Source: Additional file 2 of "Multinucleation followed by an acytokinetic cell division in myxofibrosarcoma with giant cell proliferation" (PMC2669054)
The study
The authors work with two human myxofibrosarcoma cell lines, NMFH-1 and NMFH-2, which contain mononuclear cells and some multinucleated giant cells. They stain for the proliferation marker Ki-67 and follow living cells by time-lapse microscopy to ask how the multinucleated cells form.

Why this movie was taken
It is the file on the dynamics of multinucleation; its companion, Additional file 1, shows normal cell division. Untreated cells on non-coated dishes were filmed in an incubator microscope (Olympus LCV100, 37°C, 5% CO2). The view is a single grey panel, apparently transmitted light; no fluorescent marker is described. Pictures were taken every 15 min for up to 72 h, but the span of this clip is not stated and many file frames are repeats. No clock or scale bar is visible in the two frames checked. Which of the two lines is shown is not stated.

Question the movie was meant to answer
How does a cell come to have more than one nucleus: by cells fusing, by division without separation of the cytoplasm, or in some other way?

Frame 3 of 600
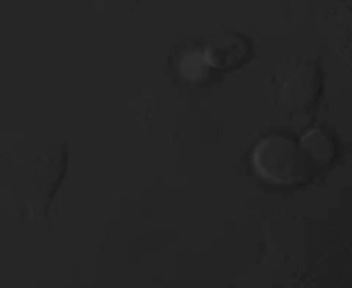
These are human myxofibrosarcoma cells, adherent tumour cells of mesenchymal type, growing untreated on plastic as a mix of mononuclear and multinucleated giant cells. In a normal division, such a cell loosens its grip and rounds up under cortical tension. It then segregates its chromosomes, and a RhoA-driven actomyosin ring pinches it in two. The daughters respread, joined by a thin midbody bridge until ESCRT-III cuts it. A binucleate cell can arise if that ring fails or regresses, if the bridge is never cut and the daughters merge again, or if two separate cells fuse. Only continuous tracking of the same cells can tell these apart.

At the start, some cells are spread so thinly that little more than a curved margin shows, while others are rounded and refract light strongly. The most telling is a large round body pressed against a smaller one, with a notch between them. This could be a dividing cell with an ingressing furrow, though the unequal sizes would be unusual, or simply two cells in contact. A second pair, one body bright and featureless and the other granular, is equally ambiguous; the bright one may be a mitotic, loosely attached or dying cell. No nuclei or chromosomes can be resolved confidently, so neither fusion nor failed division is yet favoured.

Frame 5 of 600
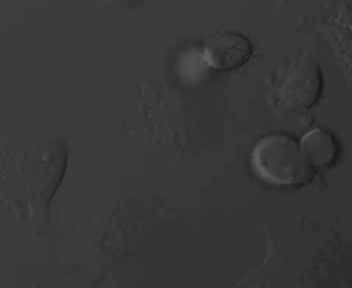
The cells have not visibly moved or changed shape: both rounded pairs keep the same outlines, and the notch in the large-and-small pair neither deepens nor relaxes. The fade-in of the clip makes more detail visible, so the apparent new structures are not cell growth.

That detail shows how the cells are attached. Fine spikes project near the junction of the unequal pair and from the free edge of the granular oval cell. They could be retraction fibres, the actin-rich tethers a rounding cell leaves at old adhesion sites, or short filopodia of a cell respreading; a still view cannot separate these. Granular, very flat cytoplasm between the rounded cells and the tapering cell at the edge of the field belongs to well-spread, probably interphase cells. The bright featureless body is blurred beside its sharp neighbour, so it probably sits higher and is weakly attached. Division and simple contact both remain possible for the unequal pair.

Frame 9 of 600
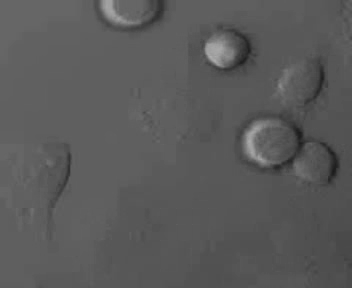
Several cells changed between two recordings, in one step rather than gradually, so what happened in between is lost (probably 15 min, longer if pictures were skipped).

The unequal pair now looks like two separately bounded round cells touching over a short contact: the larger body has become smaller and rounder, and its partner has swung to its other flank. That argues against the two merging here. Late cytokinesis would fit, but so would two loosely attached cells rolling against each other, and no furrow or midbody is resolved.

The blurred body is no longer beside the granular oval cell, and that cell is now a smooth, bright, featureless dome. The body has probably swung on top of it and hides its granules, though it could have drifted off. The outline below has not enlarged, which gives no support to fusion. The neighbouring flatter cell has drawn in its ragged margin to a compact oval fringed by short spikes, probably retraction fibres, suggesting contraction or early rounding. Another round cell has appeared at the edge of the field, origin unseen.

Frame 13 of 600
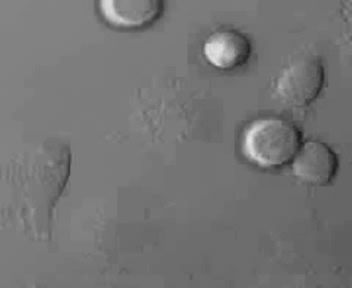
The cells hold still over this interval, which is probably a single recording repeated while the image brightens. The two round cells of the unequal pair keep the same size, boundaries and short contact, so nothing here shows them separating further or merging. The bright smooth cell and the compact oval cell with its ragged, spiky margin also stay put, so the suspected rounding of the oval cell cannot yet be tested.

The better contrast does clarify the flat cells. The loose patch of granules between the rounded cells is probably vesicles and other organelles in a very thinly spread cell whose edge cannot be seen. The tapering cell is broader than it first looked: thin cytoplasm extends from its thick curved margin toward the field edge, with several narrow strands at one end, probably retracting adhesions. The disc inside the larger round cell's bright rim could be an optical effect of its height, so it should not be counted as a nucleus.

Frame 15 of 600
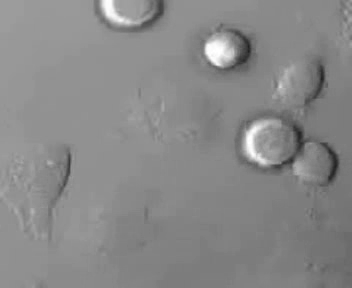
The cells hold their shapes and positions again, so this is probably still the same recording. The unequal pair keeps two complete outlines and the same short contact, and neither the bright smooth cell nor the spiky oval cell rounds or spreads further. Fusion and failed division therefore remain untested.

The flat cell at the field edge is now easier to read: its broad, granular body narrows along a second, slanting margin to a few strands at one end. These strands are probably where it is still anchored, but nothing shows them shortening, so my earlier "retracting" went too far. The granules between the rounded cells now appear as only a few faint streaks while nothing else moves. That is more likely image compression than organelle traffic, so my reading of them as vesicles is weaker, although a very thin cell may still lie there. A faint line below the smaller partner could be a retraction fibre, but is too weak to rely on.

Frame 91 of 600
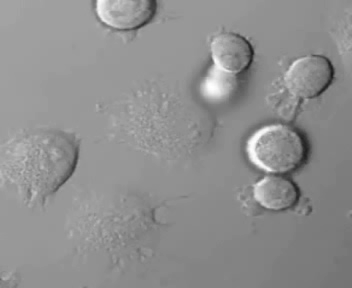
The cells are probing and crawling, and none has divided or fused. The large round cell keeps its height and size while its smaller partner flattens, extends a ruffled margin, then contracts again on another flank. A mitotic cell would normally progress through furrowing, so the pair now looks like a weakly attached round cell beside a motile neighbour, although an uncut bridge between sisters cannot be excluded.

The spiky oval cell also stays undivided, so my suspected early rounding was probably not mitotic. It repeatedly pushes out blebs and ruffles, probably driven by cortical contraction and actin assembly, and now extends a thin process to the edge of the large cell. That possible contact shows no membrane merger.

The blurred body is still there: it swings around and over the smooth cell without leaving it. It may be a sister held by a midbody bridge, an adherent dying cell or a large bleb. The granular patch is indeed a very flat cell, with another below it.

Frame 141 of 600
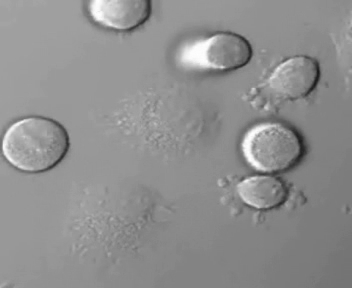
The tapering flat cell has rounded up in one abrupt step, after holding its anchored shape for most of this interval. Its thick margin and anchoring strands are gone, leaving a smooth, complete disc with granules in the middle. This is what entry into mitosis looks like: adhesions are dismantled while cortical actomyosin tension and internal pressure make the cell spherical. The pale round spots inside it, possibly nucleoli, also became harder to see just before it rounded, which would fit nuclear disassembly. Simple detachment remains possible, because no chromosomes are resolved. It is now the best candidate for testing whether division completes.

The spiky cell withdrew its process from the large round cell, rounded, then sent blebs and ruffles back toward it, so that contact was transient and not fusion. The smaller partner spread, contracted and now blebs around most of its edge, still separately bounded. The blurred body passed over the smooth cell and swung to another flank without leaving, which supports a flexible attachment.

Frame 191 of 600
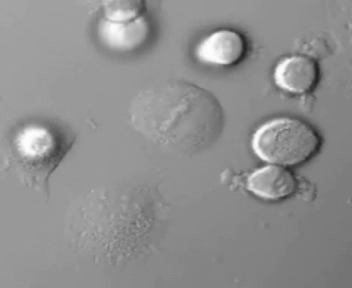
The very flat cell between the rounded ones has probably reached metaphase. It drew its granular fringe into a looser oval, then in one step gained a smooth, complete margin. Its round, nucleus-like outline has given way to an irregular bar with clearer cytoplasm on both sides. That fits chromosomes aligned at the spindle equator after nuclear envelope breakdown, in a cell that stays unusually flat, although no label confirms it. It replaces the tapering cell as the best test of whether cytokinesis completes.

The tapering cell's disc abruptly became a bright mound with a granular skirt and an anchored, slanting edge. It may have respread without dividing, or left one daughter above another; no furrow was caught, so my mitotic reading is uncertain.

The large round cell flattened into an oval, still bounded from its blebbing partner. The spiky cell withdrew its processes and rounded up, blebbing on its far side. At the field edge, two overlapping bodies appear, of unseen origin. No fusion is visible.

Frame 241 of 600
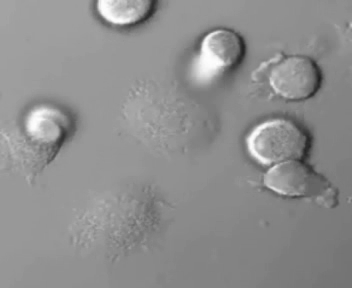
The very flat cell starts to divide in two and then becomes one again, which looks like cytokinesis failing by furrow regression. Its bar persists through the first recording. In the next, the cell has drawn apart into two rounded bodies of similar size, side by side with a pinched gap between them where the bar had been. One recording later (about 15 min if none was skipped) there is a single smaller, smooth oval without a gap, which respreads by the end of this interval as one granular sheet about as wide as before. Regression of the furrow, or reopening of an uncut bridge, would leave both chromosome sets in one cytoplasm and make the cell binucleate. Another possibility is that one daughter detached and drifted away unseen, because the oval first covers only about half the earlier area; the full-sized sheet argues against that. Nuclei cannot yet be counted.

The large round cell's granules formed a band beside a smooth, probably nuclear region, then dispersed. The spiky cell briefly reached it with a thin process, withdrew and flattened with a ruffle on another side. The smaller partner now extends a broad, blebbing protrusion away from it. All remain separately bounded. Of the overlapping bodies at the field edge, only one is visible; the other's fate is unseen.

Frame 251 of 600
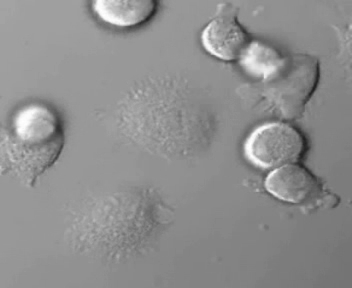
Three of the cells now form a chain, but by contact and not yet by fusion. The body attached to the smooth cell swings to its opposite flank in one step between recordings, and now lies between that cell and the formerly spiky one, perhaps partly over it. It is sharper and ragged-edged, so it probably sits lower. The smooth cell has put out a small ruffle on its far side. The spiky cell has collapsed from a rounded disc into a thin fan with a curved margin and fine strands, as expected of a motile cell spreading by actin assembly. Its border under the body is hidden, so merger there cannot be judged.

The very flat cell keeps respreading as one sheet with a fuller fringe. No trace remains of the cleft that had split it, so its halves have probably stayed merged, though its nuclei still cannot be counted. Over the tapering cell, the mound is now a nearly complete sphere above a granular sheet. That strengthens the case for two stacked bodies, sisters or strangers. The smaller partner has pulled in its protrusion and remains separately bounded.

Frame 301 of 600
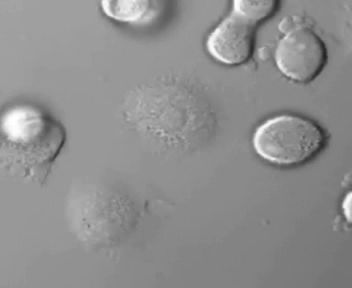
The flat cell below the central very flat cell has probably attempted mitosis and left it undivided. It drew in its granular fringe, became a smooth disc, and then showed a sharp bar across its middle with clear cytoplasm on both sides, the most convincing metaphase plate so far. At the next step the bar was gone and one side of its margin had sharpened. It now lies as a single, loosely outlined granular sheet. No furrow or separate daughter was resolved, so failed cytokinesis is likely, but its nuclei cannot be counted.

Contact alone did not cause fusion: the large round cell's partner detached and crawled off, making an uncut sister bridge unlikely, and the formerly spiky cell rounded up and separated, blebbing. The smooth cell and its attached body, however, now share a broad waist with no visible boundary. If they are sisters, their bridge may be reopening, merging them; overlap or fusion of unrelated cells remains possible.

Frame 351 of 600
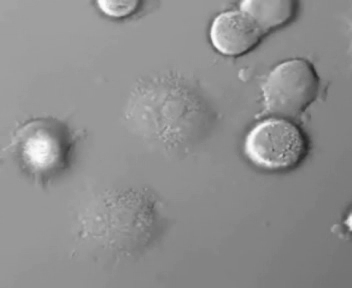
The smooth cell and its attached body have not merged: the waist without a boundary narrowed within one step, the bodies overlapped, and the near one is now a round cell with its own margin against its neighbour. My suggestion that their bridge was reopening is therefore weakened, though they still do not part, so a persistent link between sisters remains possible.

The tapering cell let go of its anchors abruptly and rounded up. The bright mound then swung out beside it as a separate sphere, a curved margin cutting into it, before settling back on top. This confirms two bodies, but their present stacking could hide either overlap or merger.

The formerly spiky cell stayed rounded, then suddenly spread broad ruffles and reached the large cell, which has rounded again with its outline intact. Both flat cells remain single sheets. The central one shows a clear disc in its middle, but the round spots that look like nucleoli lie outside it, toward one flank. The disc may therefore be a zone between nuclei rather than the cell's single nucleus, and the nuclear count stays open after its failed cytokinesis.

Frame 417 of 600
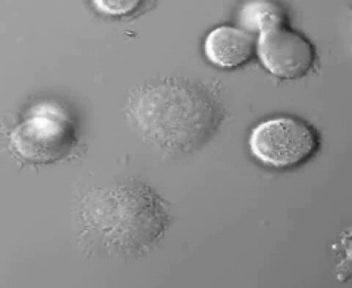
The formerly spiky cell has left the large round cell and joined the smooth pair, a change of partner by active movement with no fusion. It first held the large cell through a blebbing, ruffled edge, then let go and led toward the pair with blebs, probably driven by cortical contraction. Once in contact it kept its own margin, then in the last step became pear-shaped, its neck reaching onto one pair member, which now looks bright and blurred as if lifted. The neck's tip overlaps that body, so merger there cannot be judged. The pair itself had narrowed to a small contact, further weakening the merging-sisters idea.

The tapering cell and its mound separate, overlap and separate again behind a curved margin, so their stacking was overlap, not merger. Both flat cells stay single sheets; the central one's nucleus-like disc is now lost among granules, leaving its nuclear number unknown. The large cell's granules scattered abruptly, as they did before without division.

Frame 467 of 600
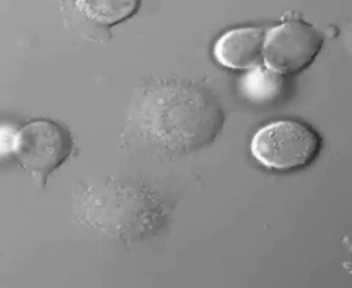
The lifted body in the trio has not fused with the formerly spiky cell: it slides across the junction between its two neighbours and comes out on the opposite flank as a separate, blurred sphere. The neck reaching it at the last note was therefore overlap or brief contact. The body stays attached near the junction, so it probably hangs on a flexible tether, either an uncut midbody bridge or persistent adhesion. The two lower cells now press together, but a boundary still divides them. The formerly spiky cell blebs on its free side, probably from cortical contraction.

The tapering cell's mound likewise slides outward to a narrow contact, as the cell draws in its skirt and rounds above one anchoring tail. Neither division nor merger is seen.

Both flat cells remain undivided. The lower one contracts briefly, exposing a smooth, clear area, then respreads. The central one again shows a single oval clear area, but a strong nucleolus-like spot lies to one side of it and fainter ones are appearing on the other, so the oval need not be its nucleus. Two nuclei flanking it are possible, but not yet clear.

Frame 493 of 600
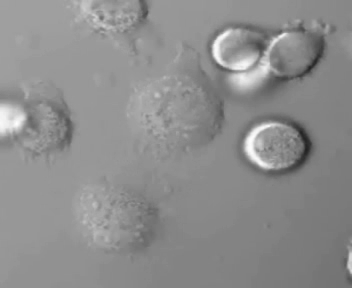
The formerly spiky cell and the smooth cell are coming apart, so their pressed contact was adhesion, not fusion. A gap opens gradually between them, and in the last step it is crossed only by short fine strands, probably retraction fibres or remaining adhesions under tension. The lifted body stays with them but slides partly across the smooth cell, whose margin still shows beneath or beside it. Whether it is tethered to one or both cells remains unclear.

The tapering cell first stays round while its mound moves out to a narrow contact and its tail shortens. It then abruptly respreads as a granular sheet with a ruffle, the mound overlapping it again, so this rounding too produced no visible division.

The central flat cell pushes out a thin pointed sheet, probably by actin assembly, and remains one cell. The lower flat cell draws in its fringe and side process to a compact oval. It did this before its bar appeared, but no bar is visible now. The large round cell becomes more compact as its granules spread across the smooth area, again without a furrow.

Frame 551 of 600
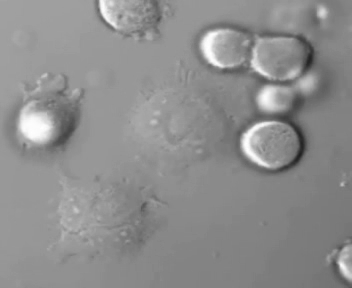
The lifted body has separated into two unequal pieces. It first hangs below the junction of the smooth and formerly spiky cells and looks two-lobed, then appears as two blurred spheres. The larger ends between the formerly spiky cell and the large round cell, the smaller beside it. This could be unequal division, fragmentation of a dying cell, or two bodies that had been overlapping; with no chromosomes or furrow resolved, I cannot choose. My single-tether explanation is now weaker.

The smooth and formerly spiky cells reverse their separation: blebs enter the gap, then the cells press together, still with a boundary. The tapering cell stays rounded with active ruffles until its mound abruptly moves back over it.

The central cell now looks binucleate. Two groups of bright round spots, probably nucleoli, sit on opposite sides of an oval area in its middle, more than half a cell width apart and in the same arrangement over several recordings. In the companion film such spots lie inside nuclei, so two nuclei probably flank a central organelle zone. The lower flat cell did not enter mitosis visibly; it respreads suddenly into a thin, stranded sheet. A fine line crosses it, perhaps a membrane fold or a boundary between daughters, so its single-cell status is less certain.

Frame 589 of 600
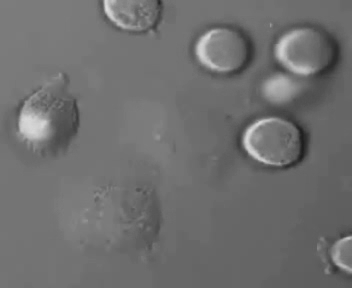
The smooth cell and the formerly spiky cell have parted completely, so even their long, repeated contact ended without fusion. The smooth cell is first drawn into a pear shape, its neck pointing at its partner. One step later a clear gap separates two smooth spheres. The partner loses its blebs as it rounds, probably through weaker adhesion and even cortical tension. The lifted body's two pieces come back together, appearing as one sphere, then two lobes, then one elongated body, so they may be linked or simply overlap.

The central cell keeps its two groups of nucleolus-like spots, three on one side and two on the other, while its middle turns into an irregular granular patch that is not a metaphase plate. This stable arrangement supports two nuclei in one cytoplasm, as expected after its failed cytokinesis. The line across the lower flat cell disappears while the cell stays one sheet and contracts to an oval, so it was more likely a fold than a boundary between daughters. That cell also carries spots on two opposite sides, though among more granules. Division without lasting cytoplasmic separation is therefore the better-supported route here, although no nuclear label confirms the count. The final faintness of both cells is only the fade-out.

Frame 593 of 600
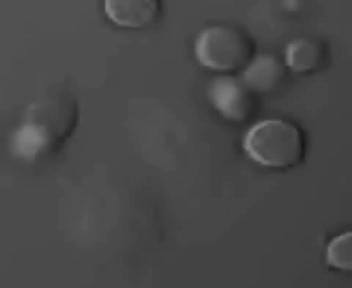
The loose rounded cells rearrange in a single step, and it is not clear where the formerly spiky cell has gone. Its large sphere is no longer there; in its place is a much smaller sphere, with a blurred round body of similar size nearby and a narrow gap between them. Two daughters after rapid cytokinesis are unlikely: each body has only about 0.6 of the lost sphere's diameter, so together they hold less than half its volume, and no plate, furrow or midbody was caught. The sphere more probably detached or moved out of view and was replaced by loose neighbours, especially as another blurred body appears at the field edge in the same step. The blurred round body could also be one of the lifted body's two pieces. The elongated lifted body now lies beside the smooth cell, which keeps its own margin, so whatever held it was flexible or easily exchanged.

The tapering cell's mound slides outward past its margin again, still without merger. The large round cell is unchanged. Loss of granules and fringes in the flat cells is mostly the fade-out, so their nucleolus-like spots can no longer be followed.

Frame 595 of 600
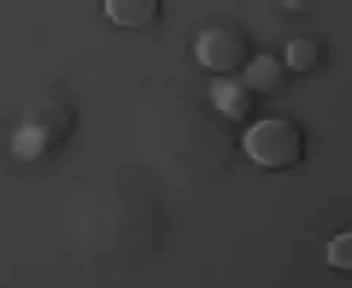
The cells do not visibly move or change shape, so this is probably still the same recording, repeated as the clip fades out. The small sphere and the blurred body keep the same narrow gap, with no furrow or bridge between them, and neither respreads as a daughter normally would after cytokinesis. Their different heights and small size fit two loose neighbours better than sisters from the lost sphere.

The elongated lifted body and the smooth cell beside it still lie close together, but nothing shows them merging. The tapering cell's mound also stays beyond its margin. The two flat cells and the tapering cell's thin sheet are fading from view because of the fade-out, which should not be read as detachment or death. The clip thus ends without a direct count of nuclei in either flat cell. Failed cytokinesis remains the better-supported route, with the central cell, which split and rejoined, as the strongest case.

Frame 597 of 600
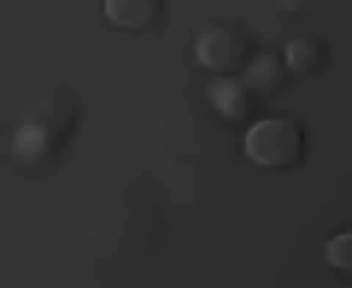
The cells do not visibly move or change shape, so this is probably the same recording fading further. The small sphere, the blurred body, the elongated lifted body and the smooth cell keep their positions and separate outlines, with no respreading, bridge or merger. The mound still lies beyond the tapering cell's margin. The two flat cells can no longer be made out; the blocky patches where they lay are compression in a dim image, not nuclei or cell edges.

What the clip supports is now clear. Repeated, long contacts between different cells ended in separation, which argues against fusion in those pairs but not in this tumour line generally. The case for failed cytokinesis rests on one cell that formed a plate-like bar, split into two bodies and became one again, and on a second whose bar vanished without a visible split. Nucleolus-like spots on two sides of each cell fit two nuclei, but a DNA marker would be needed to count them.

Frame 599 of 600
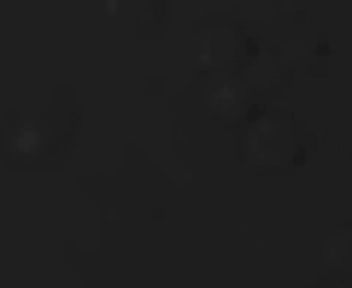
The cells show no detectable activity here: what can still be seen of them stays in place, so this is probably the same recording at the end of its fade-out. The tapering cell's mound and the elongated lifted body remain visible longest, as expected of thick, rounded bodies that bend light strongly. The large round cell is reduced to a trace, and the small sphere and the blurred body can barely be made out. Their loss of outline is therefore not lysis or merger, and the dark patches and grid-like marks are compression, not nuclei or contacts.

The origin of the small sphere and the blurred body stays unknown. The two flat cells are also lost from view, so the binucleate state suggested by their paired groups of nucleolus-like spots is probable, best supported in the central cell, but not confirmed.

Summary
These myxofibrosarcoma cells move by adhering and spreading, then rounding up, blebbing and changing partners, probably driven by actin assembly and cortical contraction. Times are frame numbers, because no clock is shown; each picture is repeated for about eight frames, so the clip holds about 70 pictures, or some 18 h if they are 15 min apart and none was skipped. By frame 91 the cells were crawling and ruffling. The tapering cell rounded by 141; at the next picture (150) it was spread again with a second, rounded body on top. The central very flat cell showed a bar resembling a metaphase plate at 191, had split into two bodies at 200, was one oval at 208 and a single sheet again by 241. The lower flat cell formed a bar at 284 that was gone by 291, without a visible split. Among the rounded cells, contacts came and went: the smooth cell and its attached body shared a waist with no visible boundary at 301, but had distinct margins by 351. The formerly spiky cell touched the large round cell repeatedly, joined the smooth cell by 417 and parted from it by 589. From about 500 to 583 the central cell carried two groups of nucleolus-like spots on opposite sides.

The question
The movie favours division without lasting separation of the cytoplasm. The central cell began to divide and its two halves became one again within one picture (191, 200, 208). In the companion film of normal division, a rounded cell with a similar bar has become two cells by the next picture, and these stay apart. Furrow regression is a known route to binucleate cells elsewhere, for example in cells expressing v-Src [PMC5412395]. The paired groups of spots in the central cell, and less clearly in the lower one, fit two nuclei. The limits are that nothing is labelled, the rejoining step itself falls between pictures, a daughter drifting away unseen cannot be fully excluded, and the lower cell showed no furrow. Rejoining of sisters is not the same as fusion of unrelated cells, which was not seen: the pairs that could be followed separated again (301 to 351, 589). This does not exclude fusion elsewhere.

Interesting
1. The two cells with plate-like bars stayed unusually flat (191, 284), whereas the normally dividing cell of the companion film rounded fully. Poor rounding could disturb the spindle or furrow and so favour failed cytokinesis, but two cells cannot show cause. Confidence is low to moderate. Filming labelled histone and membrane every few minutes, while altering adhesion or cortical tension, would test it.

2. A rounded body rode over the tapering cell, slid out and returned (301, 351, 417, 467, 593), and another body moved among neighbours. They could be loosely adherent cells, uncut sisters, or cells attempting to enter a neighbour (entosis). The movement is clear; the cause is not. Confocal imaging with mixed-colour cells and a midbody marker would separate these, and would also test fusion directly.

3. The tapering cell rounded and respread repeatedly (141 to 150, around 316 to 351, 467 to 493). The first rounding may have been a mitosis, because the second body appears in the very next picture, though no plate or furrow was caught and the body could have arrived from outside. The later roundings produced no new body, so non-mitotic contraction is more likely. A cell-cycle reporter and mild inhibition of ROCK or myosin II would help decide.

